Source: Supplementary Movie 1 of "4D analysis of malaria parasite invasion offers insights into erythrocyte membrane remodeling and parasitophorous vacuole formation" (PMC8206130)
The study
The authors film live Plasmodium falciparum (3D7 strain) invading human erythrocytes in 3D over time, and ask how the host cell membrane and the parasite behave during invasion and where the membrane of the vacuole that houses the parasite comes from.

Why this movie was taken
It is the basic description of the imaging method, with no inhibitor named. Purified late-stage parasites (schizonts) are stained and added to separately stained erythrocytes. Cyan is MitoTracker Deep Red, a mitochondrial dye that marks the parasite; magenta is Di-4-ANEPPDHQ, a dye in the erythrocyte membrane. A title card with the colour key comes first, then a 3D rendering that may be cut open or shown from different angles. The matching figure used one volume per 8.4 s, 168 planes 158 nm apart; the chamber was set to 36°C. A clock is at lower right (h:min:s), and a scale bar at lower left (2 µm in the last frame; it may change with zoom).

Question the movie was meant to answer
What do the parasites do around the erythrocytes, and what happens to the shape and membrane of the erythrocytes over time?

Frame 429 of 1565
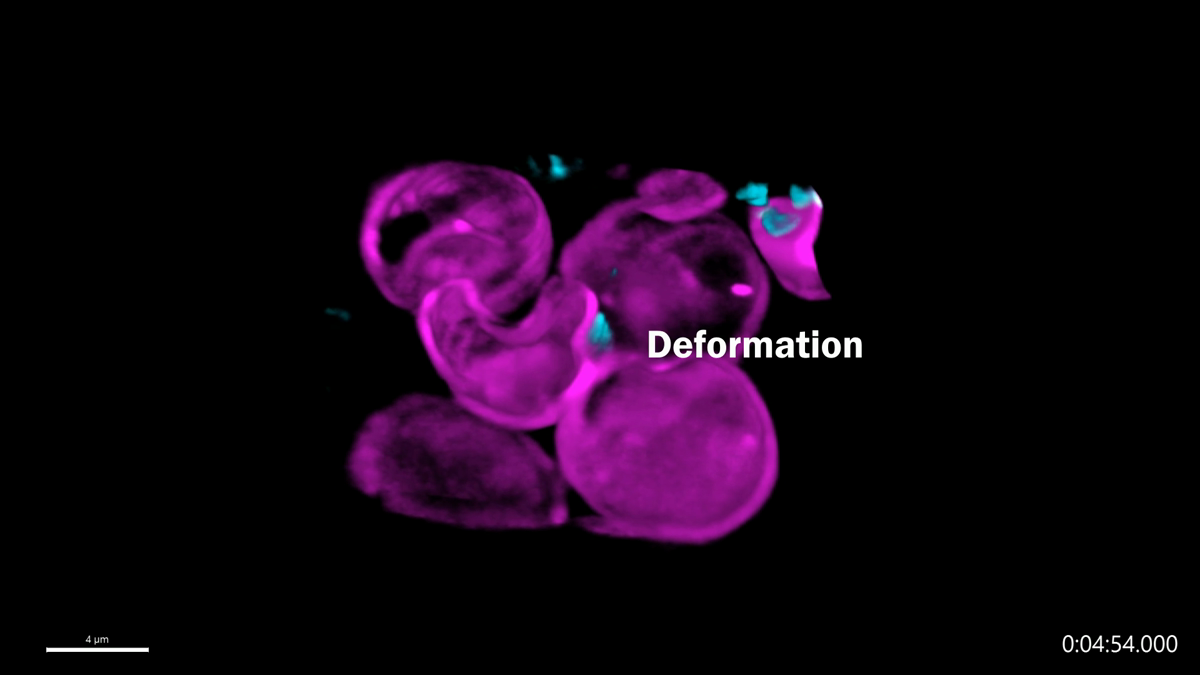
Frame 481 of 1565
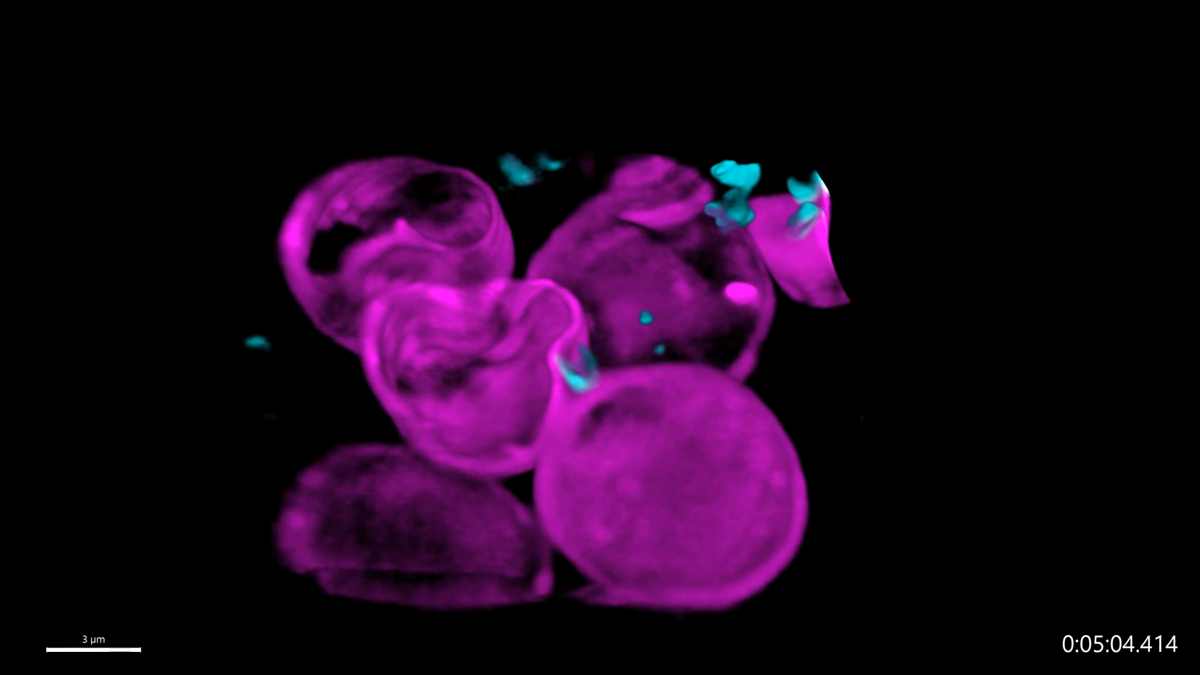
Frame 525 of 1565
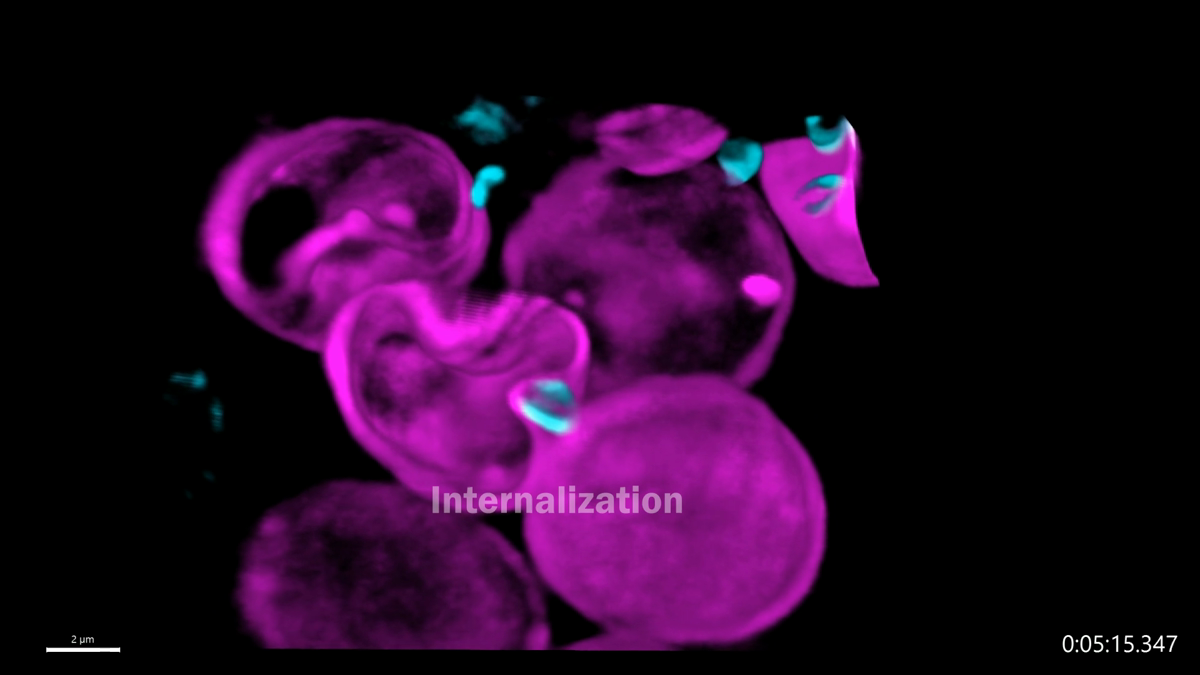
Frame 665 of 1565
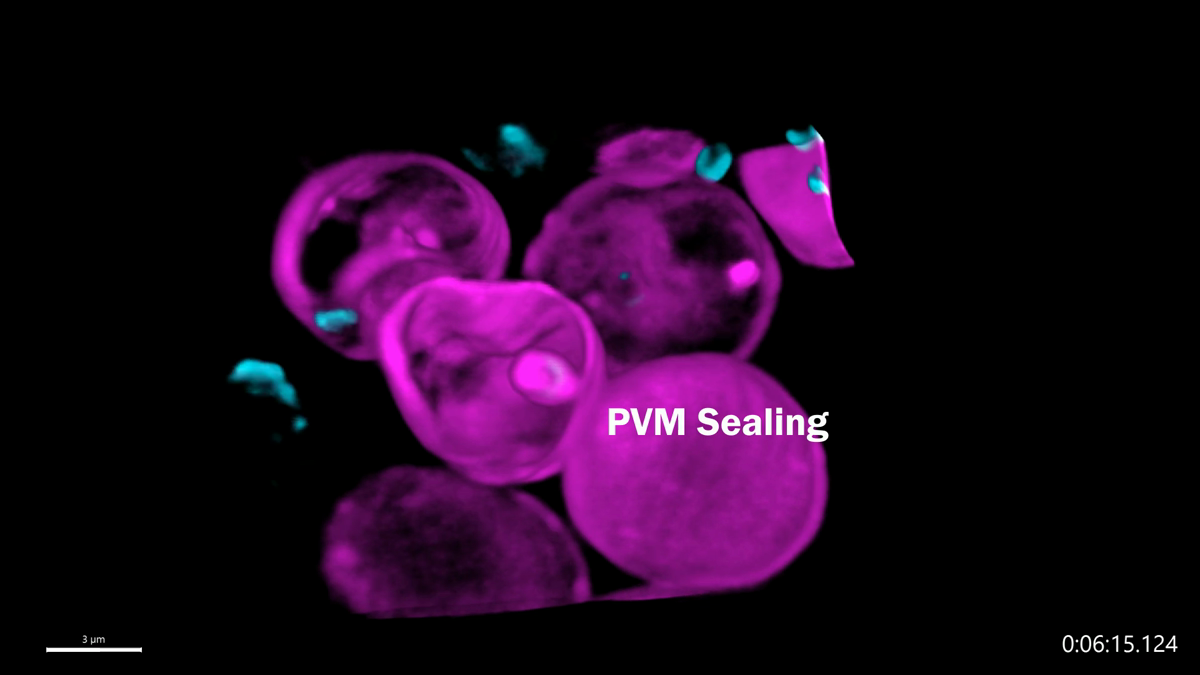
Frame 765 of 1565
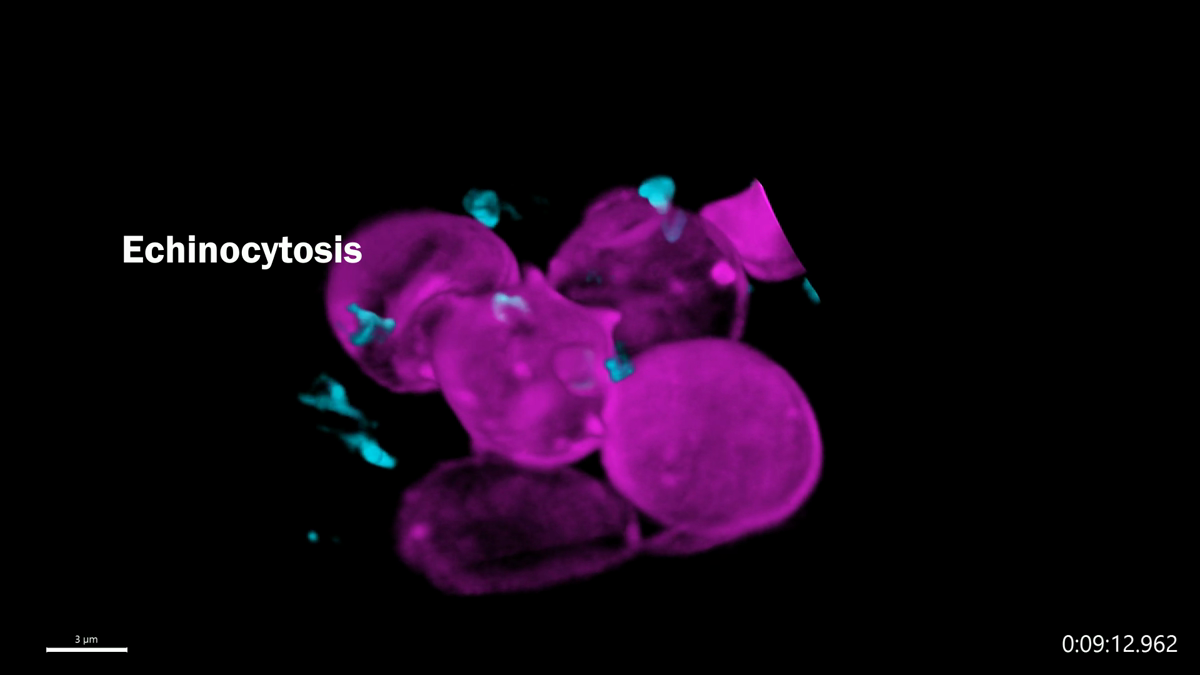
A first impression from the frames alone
A bright membrane-dye cap sits ahead of the entering parasite. Frames: membrane dye is concentrated at the pocket end facing the host interior (5:13–5:27), beyond the MitoTracker ring, and a lopsided bright lining persists at 6:15–6:25, looking brighter than much of the host's outer membrane. Established: rhoptries discharge at the apical, leading end, and Di-4-ANEPPDHQ emission depends on lipid environment. Inference: the nascent vacuole may hold folded or excess membrane ahead of the parasite, or lipid of altered order. Projection through a tangential membrane could also brighten it.

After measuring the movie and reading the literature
Bright membrane cap ahead of parasite: probably optics
In one filmed invasion the membrane stain is brightest at the inner tip of the parasite's entry pocket, but the display is saturated there, equally bright patches lie on the host surface, and no clear front cap was found in four other entries that could be scored, so crowded, blurred membrane is the likeliest but untested cause.

The deciding tests (unclipped raw intensity, GP along the pocket, electron microscopy) could not be run, so the cause below is inferred.

A merozoite enters a red cell by pushing into a pocket of host membrane that closes behind it. In one Di-4 invasion, the only one that could be scored, the dye is brightest at the inner end of the pocket, ahead of the MitoTracker outline. In frames 559, 604 and 634 that end reads 249-255 and the lower side about 157-206.

This does not establish extra membrane. The cap is at the display ceiling, and the host's left rim and dimple are equally clipped. At 5:52 the ring is almost evenly bright; at 6:26 it has two bright sides, one toward the entry point. Only a few volumes lie behind the many frames.

Four other entries, all with PKH26, show no clear front cap (0 of 4). In the main movie's second experiment (two merozoites), the rear is brighter than the front in 12 of 13 measurements; the exception is frame 997 (front 153, rear 146). Rear values reach 254 beside the dimple, so the measurement can detect a bright side. In Movie 3 the upper side is brightest in all but the last frame (216-255; rear 254 at frame 355). Movie 2 has bright side walls and dimmer ends, by eye.

Some measurements go the other way. In Movie 3 frames 335-339 the front (188-208) exceeds rear (162-192) and bottom (156-157), with a bright upper-front patch. In the second experiment the front at frame 979 is 200, against 186-197 at the sides and 143 on the host rim. A weak or oblique front excess is therefore not excluded, and PKH26 cannot test a Di-4-specific lipid effect. Movie 8, the same dye, is confounded by RON3 colour.

Fig. 1a suggests why the cap looks solid: the XY ring is bright nearly all round, though thicker on its inner side, while XZ shows a thick cap where the host's top membrane is also smeared along z. The authors, however, describe near-isotropic resolution. MitoTracker can leave the front unstained. I infer that unresolved, curved walls around that tip, plus clipping and cyan shading, make the cap.

The nearest known result is the source paper's GP rise over the whole parasite-associated membrane, read as cholesterol (Fig. 5, n = 8). Only a tip-peaked gradient would be new, and it is untested: the cholesterol movie could not be opened. Fig. 2d argues against large membrane additions, not a small fold. The Supplementary Information PDF was not opened.

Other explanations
1. Locally altered lipid/cholesterol at the leading tip (about 15%). For: Di-4-ANEPPDHQ responds to cholesterol, and GP rises over the parasite-associated membrane from early internalisation, n = 8 (Fig. 5a-b). Against: one intensity channel, not a ratio; the paper plots an average, no tip gradient; asymmetry is largely gone at 5:52. Untested: Movie 9 could not be opened.
2. Folded or excess membrane, or secreted rhoptry membrane, ahead of the parasite (about 12%). For: EM whorls cited in the paper's introduction; RON3 enters the invagination; Movie 3 upper-front patch with PKH26. Against: no clear cap in 4 other entries (two in the main movie, Movies 2 and 3); host plus vacuole area stays near 100% (Fig. 2d, n = 16), a test that cannot see a sub-micron fold; parasite membrane is not stained by erythrocyte dye unless dye flows into it. No electron microscopy was available.
3. Orientation-dependent dye excitation as the main cause (about 8%). For: rim and pocket are both brightest on the left. Against: the right rim is dimmer (about 196-235); polarisation untested.

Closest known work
PMC8206130 (source, opened): nearest. Same dye and event; reports vacuole-wide GP/cholesterol enrichment and RON3 delivery to the pocket. What would be left as new is only a gradient with its peak at the leading tip, and that is not established here. PMC7026401 (opened, keyword passages): label-free holotomography of invasion in which the inner cholesterol-containing erythrocyte leaflet surrounds the parasite; no leading cap in the passages read. PMC4058088 (search abstract only): FLIM finds cholesterol lower in vacuole than host membrane in parasitised cells, a different stage. PMC8989874 (search abstract only): RhopH2/3 proteins released into the nascent vacuole.

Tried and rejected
Movie 4 orthogonal Di-4 slices: pocket lies in a folded rim, not scorable. Movie 5, R1 and cytochalasin D: sampled frames give no pocket to score, so there is no negative control. Movie 8 same-dye slices: RON3 colour contaminates most pocket frames, so it is inconclusive, not a negative. Movie 2: judged by eye only. Movie 9, the best test for a GP gradient: movie limit reached. Host-rim values at angles contaminated by captions were not used. Three literature searches returned no paper that tests a leading cap.

